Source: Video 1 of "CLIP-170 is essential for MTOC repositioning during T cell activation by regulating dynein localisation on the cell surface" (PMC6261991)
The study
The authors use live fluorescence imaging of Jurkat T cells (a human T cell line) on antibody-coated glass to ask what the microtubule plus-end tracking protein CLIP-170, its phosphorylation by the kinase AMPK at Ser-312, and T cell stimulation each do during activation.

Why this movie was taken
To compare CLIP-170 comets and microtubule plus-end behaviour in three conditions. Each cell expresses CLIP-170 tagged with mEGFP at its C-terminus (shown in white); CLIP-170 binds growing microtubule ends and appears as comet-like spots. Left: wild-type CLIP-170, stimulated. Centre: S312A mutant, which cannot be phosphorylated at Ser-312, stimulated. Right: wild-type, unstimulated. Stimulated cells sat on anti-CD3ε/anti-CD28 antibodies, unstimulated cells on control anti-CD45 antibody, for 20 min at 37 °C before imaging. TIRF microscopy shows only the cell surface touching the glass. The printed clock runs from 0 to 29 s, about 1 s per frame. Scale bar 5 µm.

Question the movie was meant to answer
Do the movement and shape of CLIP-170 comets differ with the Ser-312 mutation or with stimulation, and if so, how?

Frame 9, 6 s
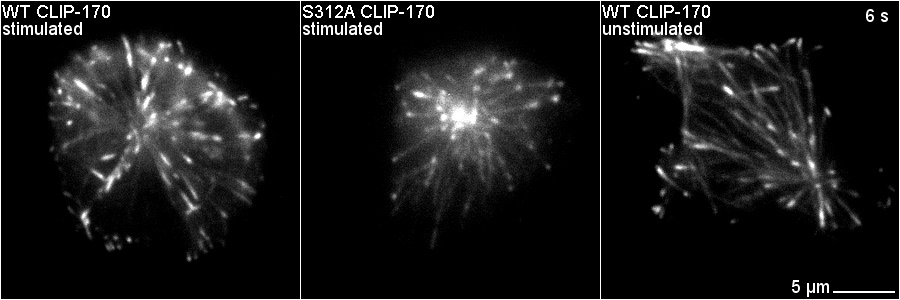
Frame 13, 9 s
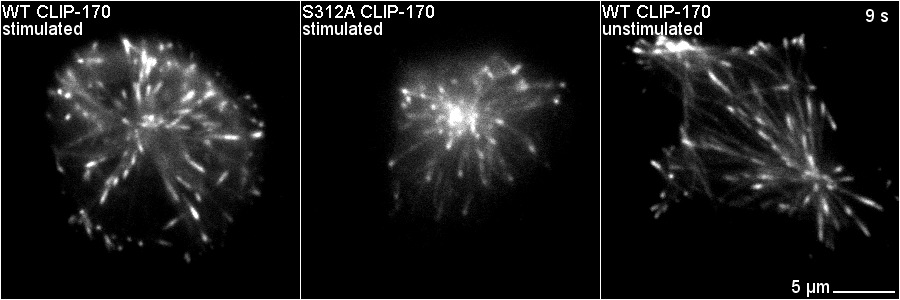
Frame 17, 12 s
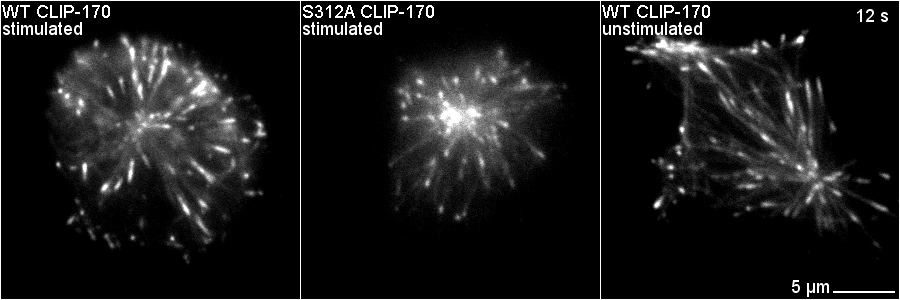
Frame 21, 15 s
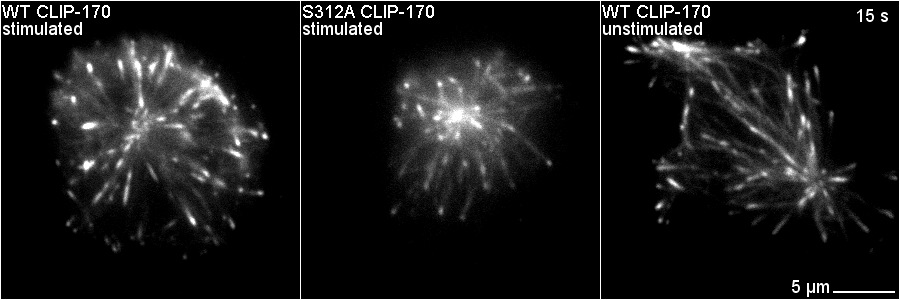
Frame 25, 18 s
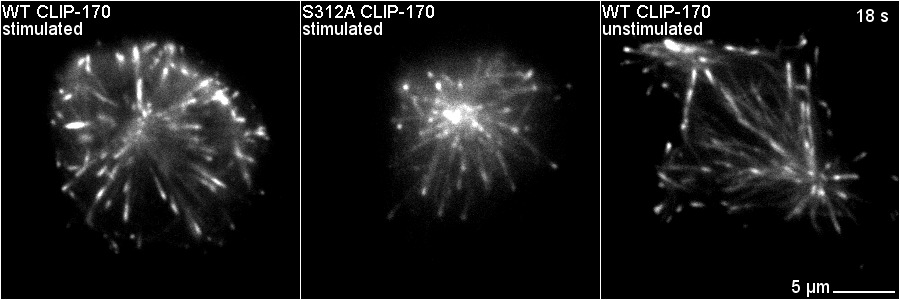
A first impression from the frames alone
A wild-type plus end stalls and changes orientation, yet keeps a bright CLIP-170 patch for about 7 s. Seen: an elongated comet runs nearly sideways away from the lower-left spoke from 6 to 9 s. At 10 s the signal in the same place is oriented roughly at right angles to that path. It then barely moves until about 17 s and is brighter around 15 s than when it arrived. Known: CLIP-170 normally turns over within seconds and leaves an end that stops growing. Inference: the end may be captured or growing against an obstacle while its tip buckles, or CLIP-170 may be held by a cortical partner rather than by fresh lattice. This departs from the simple reading that stopped ends lose CLIP-170, and it happens with the wild-type protein. A second end arriving from another direction is the main alternative, since a short stub at the new angle may already be present at 9 s.

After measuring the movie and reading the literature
Several crossing microtubule ends mimic one stalled, turning end
A bright spot that seems to be one microtubule tip stopping and turning in a T cell is better explained by at least three tips meeting at one place, one of which really does move very slowly for a few seconds.

What cannot be tested comes first: with no tubulin or EB1 in this cell, the parts of this patch cannot be assigned to microtubules directly, and display saturation hides true intensities. The verdict rests on one event in one cell.

CLIP-170 marks growing microtubule ends, so a bright mark that stops, turns and stays would suggest an end held without growing. The first reader saw this between the hub and lower-left margin of the stimulated wild-type cell. The bright patch with changing axis is real; one stalled, turning end is not supported.

After removal of ten duplicate frames, signal stays near (85,166) from about 9 to 17 s, near vertical at 10-12 s and at 35 degrees by 15 s. The vertical piece is not simply the incoming comet turned round: a separate stub lies below its course at 8 s, at 63.8 against a background of 4.4 +/- 3.2. The incoming comet moves at 0.46 um/s; a dim spot lies near its predicted edge at 11 and 12 s (51.5 and 54.7 px against 51.0 and 56.7), where a spot within 2 px is expected by chance 2.2% of the time. It then slows and fades. A third comet is separate at 13 s, merges at 14-16 s when the patch brightens, and leaves at about 0.29 um/s, near the paper's wild-type mean. Three limbs part at 17-18 s.

Several results go against a pure relay. The dim spot carries about 4 k units against 13-15 k for the incoming comet, so some of it may have stayed. Censored fits find a vertical component nearly in place from 10 to 15 s, so a slow end, advancing about 0.05 um/s, does contribute for 3 to 5 s. Those fits favour more components everywhere, so they cannot count ends. I therefore put overlap plus one slow end at about 0.8 and a buckled incoming tip at about 0.12.

Elsewhere, 5 of 9 long-lived sites inspected in S2 and S5 clearly hold more than one comet; 4 are undecided and one might be a stationary end. Signal at the same place at 2-4 s is a comet passing through.

The source paper measures comets along traced single paths; the passages and figures examined do not discuss this. Pausing and buckling of Jurkat microtubules on anti-CD3 are known from tubulin imaging (PMC7817182). What would be new, CLIP-170 retained on such an end, is untested here.

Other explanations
(1) The incoming end is blocked or captured and buckles through about a right angle (about 0.12). For: most brightness stays in the patch; a vertical component stays put at 10-15 s; buckling with a stationary tip is known in Jurkat cells (PMC7817182). Against: stub present at 8 s; spot on the old course at 11-12 s (2.2% chance each within 2 px); the later rotation coincides with a visible arrival.
(2) CLIP-170 held by a cortical partner on a non-growing end (about 0.04). For: about 0.05 um/s while saturated at 10-13 s. Against: it still creeps, its fitted amplitude drops at 14-15 s, and the later brightness coincides with another comet. Untested without turnover data.
(3) Axial motion in the TIRF field as the main cause (about 0.04). For: stub rises from 2.0 to 6.3 k units in 1 s. Against: does not make the arrivals and departures. May contribute.
(4) Duplicate frames or splice: rejected.

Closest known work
PMC7817182 (opened in passages), nearest: Jurkat cells on anti-CD3, tubulin imaging; at the periphery 44.2% of microtubules paused (8.3 +/- 5.6 s) and 40.9% buckled with a stationary tip. Same: cell line, stimulating glass, TIRF, and the pause or buckle the reader proposed. Differs: tubulin and EB3, not CLIP-170. Left as new: only whether CLIP-170 stays on such an end, which this movie cannot show.
PMC5383399 (opened in passages): KIF21B induces pausing; no CLIP-170 result in those passages.
PMC8966475 (opened in passages): EB3 tips at 1 s in T cells on anti-CD3; nothing on this event.
PMC8664194 (opened in passages): comets pass through CLIP-170 overexpression patches in NIH3T3 cells; here the signal separates into moving comets.

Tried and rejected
Persistence as a sign of something special: longest-run patches of 8 s or more at threshold 60 / 90: this cell 22 / 9, S312A 15 / 0, unstimulated 14 / 8, S2 vehicle 13 / 2, S2 compound C 38 / 9, S2 S312D 6 / 2, S5 42 / 15. Present in 7 of 7 cells at 60 but 6 of 7 at 90; counts depend on brightness and include hubs and margins, so no comparison of conditions.
Fixed hot spot: the signal there at 2-4 s is a comet passing straight through.
Integrated intensity and censored multi-component fits to count ends: both inconclusive.
Other movies as proof that long-lived sites are successions: 5 of 9 yes, 4 of 9 undecided.

